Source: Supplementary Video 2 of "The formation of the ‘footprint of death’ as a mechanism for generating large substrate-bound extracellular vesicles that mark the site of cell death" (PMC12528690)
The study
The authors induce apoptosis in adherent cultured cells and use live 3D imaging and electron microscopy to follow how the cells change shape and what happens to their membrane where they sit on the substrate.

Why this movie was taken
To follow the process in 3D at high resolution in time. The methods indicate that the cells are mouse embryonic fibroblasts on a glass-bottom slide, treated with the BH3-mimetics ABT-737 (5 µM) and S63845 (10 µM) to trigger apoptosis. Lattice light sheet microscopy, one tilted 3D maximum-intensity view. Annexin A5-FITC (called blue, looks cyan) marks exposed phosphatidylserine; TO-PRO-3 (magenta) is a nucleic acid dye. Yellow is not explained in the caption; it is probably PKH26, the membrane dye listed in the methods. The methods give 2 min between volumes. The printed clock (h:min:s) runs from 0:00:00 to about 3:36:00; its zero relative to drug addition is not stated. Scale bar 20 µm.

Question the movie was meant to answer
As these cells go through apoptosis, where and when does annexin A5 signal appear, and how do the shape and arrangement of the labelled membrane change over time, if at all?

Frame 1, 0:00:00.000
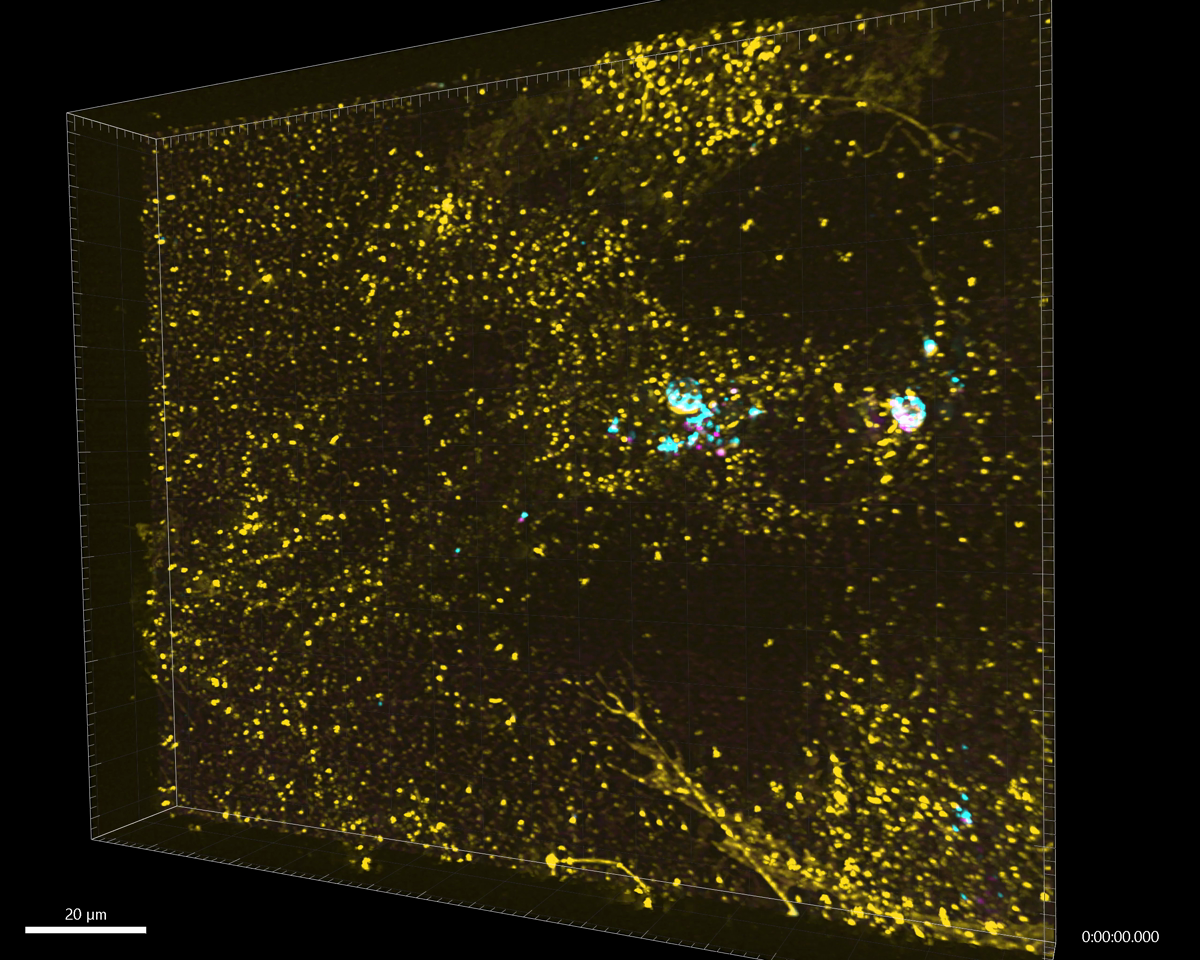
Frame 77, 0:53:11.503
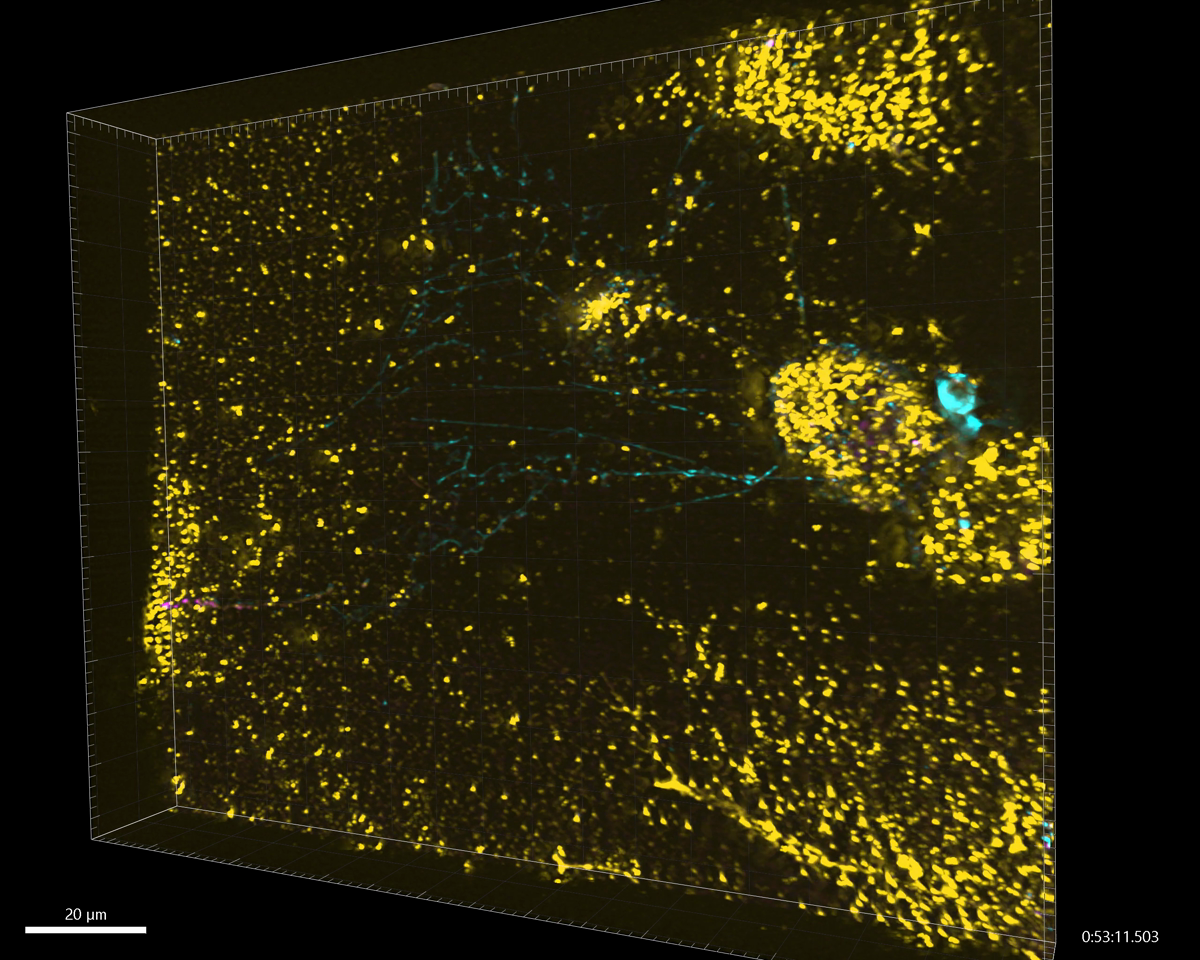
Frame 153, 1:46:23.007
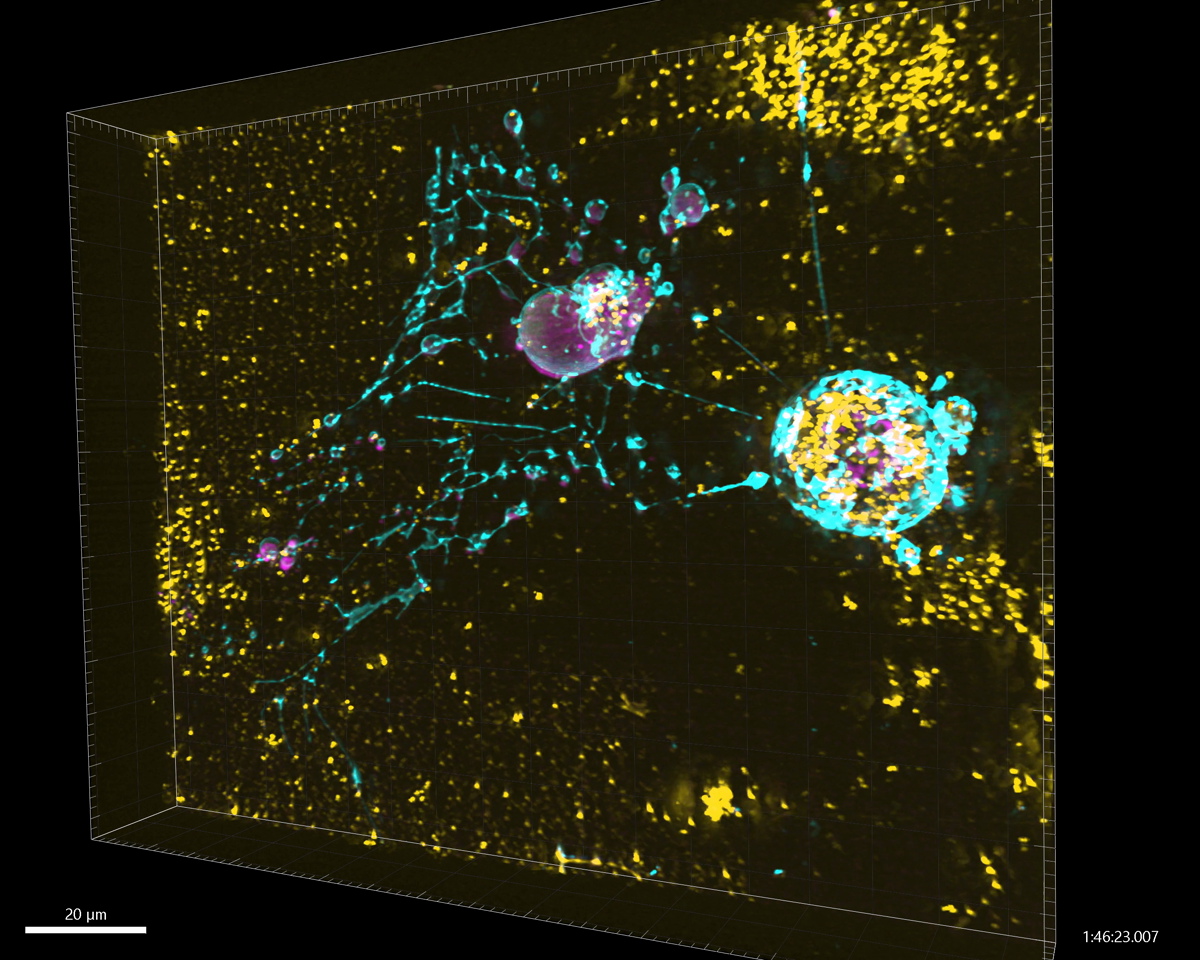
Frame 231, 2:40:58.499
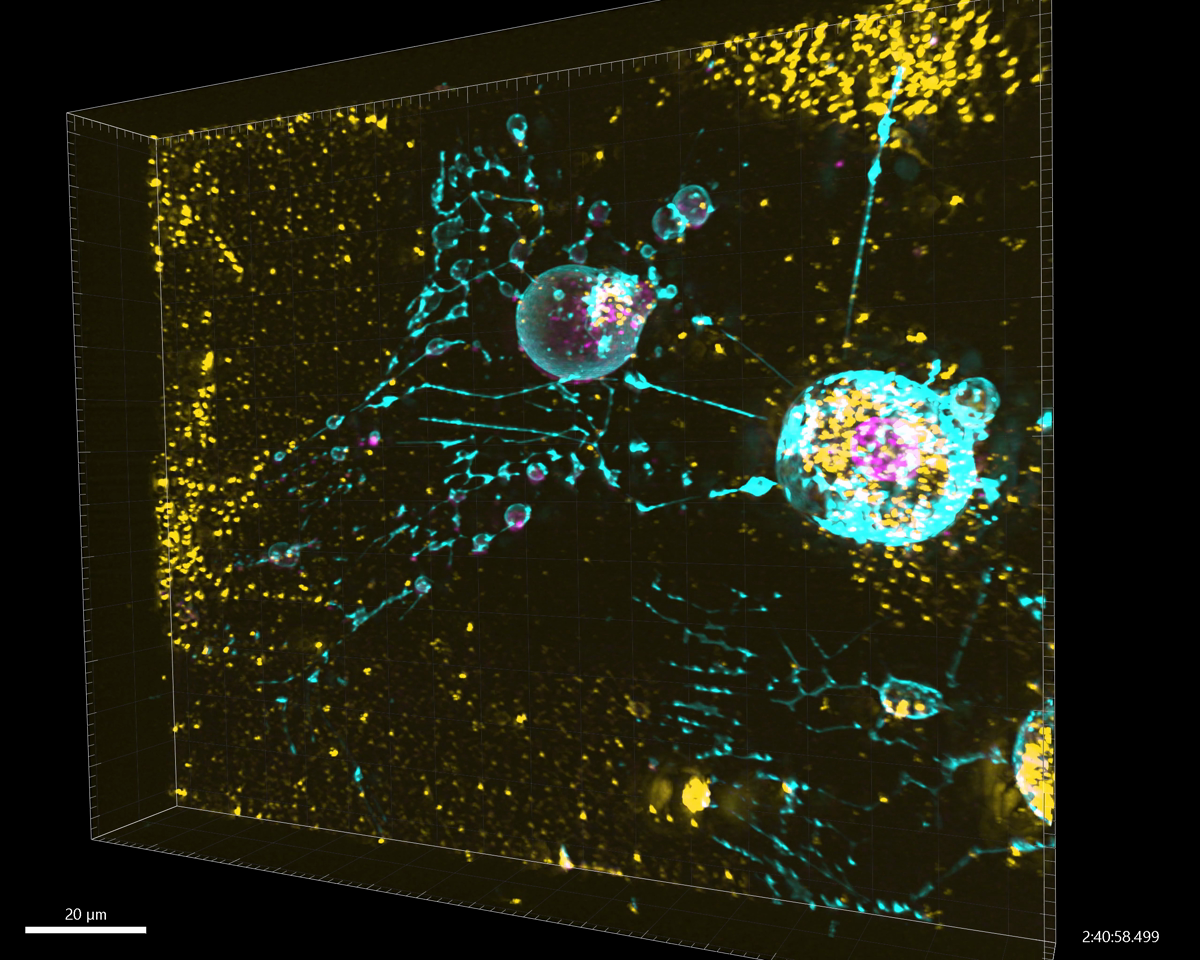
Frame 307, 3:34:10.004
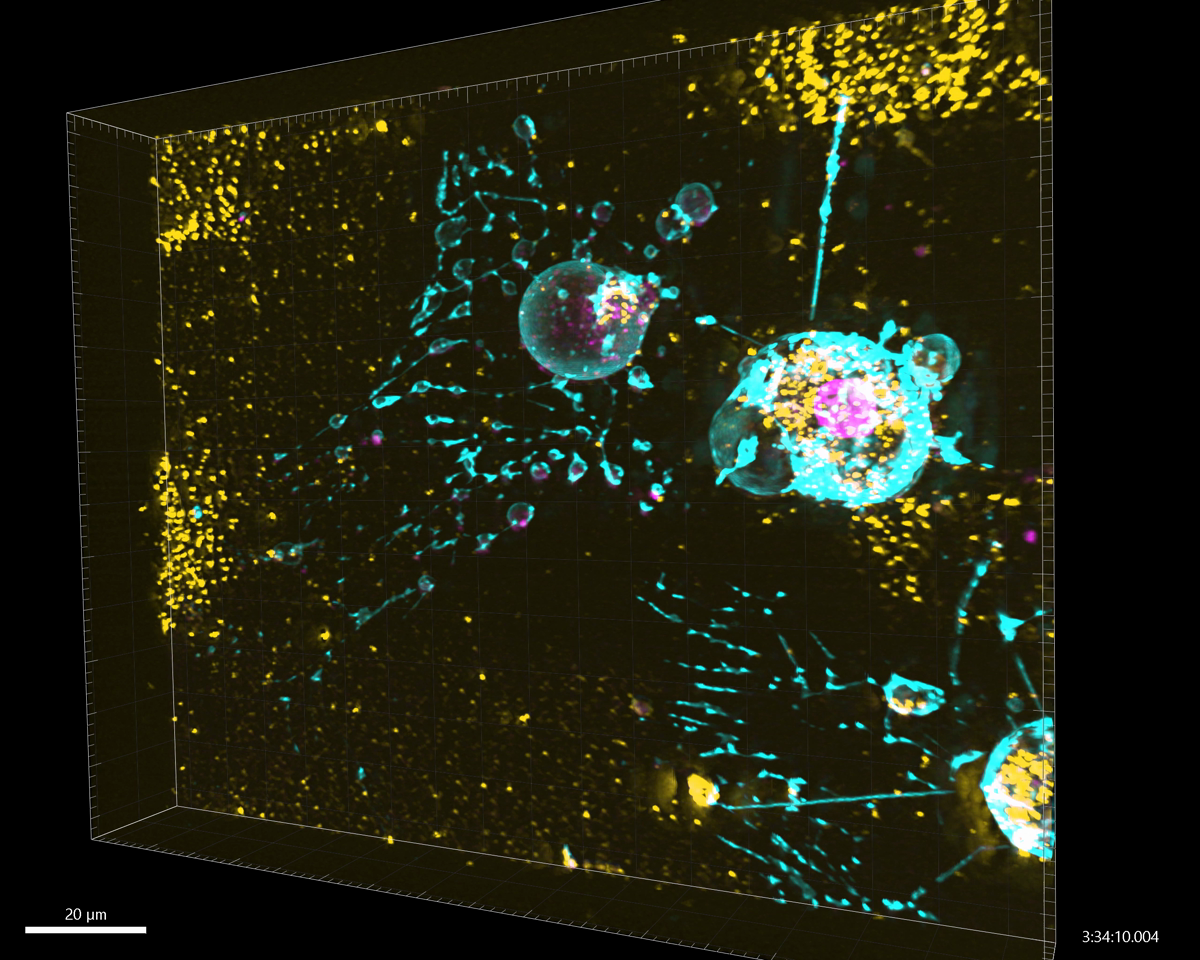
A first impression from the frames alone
Footprint pieces expose phosphatidylserine about 45-55 min after withdrawal, mostly as separate dashes from the start. Seen: the cell retracts at about 1:24-1:26, and annexin A5 appears at about 2:08-2:22 over much of the footprint at once, largely as short dashes rather than the long continuous strands first seen in the central cell's footprint. Inference: if the dashes are already disconnected, each must carry what it needs to scramble, such as active caspase and scramblase, or must passively lose flippase activity after ATP runs down. Either would mean delayed, cell-independent phosphatidylserine exposure in anucleate remnants.

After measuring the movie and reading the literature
Dying cell's footprint shows death signal later
In two dying cells of one movie, the threads left on the glass began to show the "eat me" lipid about 30 to 50 minutes after the cell pulled away, but whether any thread was cut off from its cell by then cannot be told from this movie.

What cannot be tested comes first. No marker in this movie outlines the strands before annexin does, the lower cell's body is outside the field from about 106 to 148 min, and nothing reports caspase, scramblase or ATP. The claim that anucleate pieces act alone is therefore untested.

The delay is seen. When the lower fibroblast pulls back at about 1:25, its footprint is dark in annexin. Of 72 annexin sites, 69 have a measurable onset, median 134 min, with half-maximum at 148 min. The lag is about 42-49 min on the distal side and about 30-35 min beside the field edge, which cleared later. All thirds of the footprint reach half-maximum together. The central cell, measured the same way, lags about 30-35 min. So 2 of 2 footprints in this movie show it, and A431 cells in Video 1 do too at 20-min steps.

Whether the dashes were separate from the start is seen only in part. The merged view hides faint cyan. The blue channel shows polygons, diagonals and a strand running to the edge where the body left, at 128-141 min. Some dash rows at the left nevertheless keep gaps at background while they brighten, and the lower footprint is less connected than the central one.

In the one cell where both can be timed, body and footprint become positive in the same volume, 48.3 min. I infer a clock set by the dying cell. Against a signal flowing out from the body stand several results: the central footprint then brightens ahead of its body, A431 fans are bright while bodies are still mainly red, and an MEF in Supplementary Fig. 7 looks footprint-first. In the lower cell, onset is if anything slightly later on the body side (p = 0.059). A state set before withdrawal, local machinery, or better annexin contrast on thin strands could each give this.

The source paper already states and shows retraction first, gradual exposure second, and its MEF images contain both dashes and linked strands. Severed axons are known to expose the lipid after a lag, without caspases, so autonomy is plausible elsewhere but unshown here. What remains is a timed second example, in two cells, of the paper's own sequence. A uniform membrane reporter with strands cut before onset would settle autonomy.

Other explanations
1. Some pieces were isolated before onset and carried their own active machinery (about 15%). For: persistent gaps, no gradient and footprint-first brightening. Against: visible links and edge strand; same-volume onset with the body in the central cell. 2. Passive flippase loss after ATP decline in isolated pieces (about 5%). For: severed axons expose PS from about 2 h without caspases, and energy status controls it (PMC6214901), so this is possible in principle. Against: the central footprint matched its body; no ATP data; in apoptosis flippase loss alone is reported as insufficient. 3. Slow annexin detection (about 5% as the main cause). For: signal climbs for over 30 min and smaller sites cross later (rho -0.27, p = 0.025 lower; -0.45 central). Against: annexin was already binding other structures in the same field before onset. Not a rival for the lag but for the word 'dashes': display masking of faint links by yellow is seen (checks against 5, 8); how much of the broken look it explains is not measured beyond that. Annexin entry through leaky membrane: free GFP is kept in A431 footprints, not tested in this movie.

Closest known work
PMC12528690 (source, opened): same delayed exposure on footprints; what is left is the lag in minutes at 2.1-min steps for two MEF footprints, the absence of a gradient in one, and same-volume onset of body and footprint in one. PMC6214901 (opened, passages): severed axons, anucleate pieces, expose PS from about 2 h; caspase inhibitor has no effect after axotomy, halves it after NGF withdrawal; energy status matters. So delayed exposure in isolated anucleate pieces is already known in neurons; not shown for apoptotic footprints. PMC10113483 (review, passages opened): caspase-3 activates Xkr8 and inactivates ATP11A/C. Not opened, search result only: PMC4490561 (beaded apoptopodia), PMC5674152 (retraction fibres break, migrasomes detach).

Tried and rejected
A wave from the body: not found. The lag as a peculiarity of the lower cell: rejected, the central one lags too. Timing the lower body: not possible. Body later than footprint in the central cell: a fixed-threshold pixel count suggested about 6 min, but after subtracting yellow bleed both start at 48.3 min; only the later rise differs. Yellow as a continuity marker: unusable. Connectivity values depend on threshold and field edge, used only as a rough comparison. First script failed on an import.

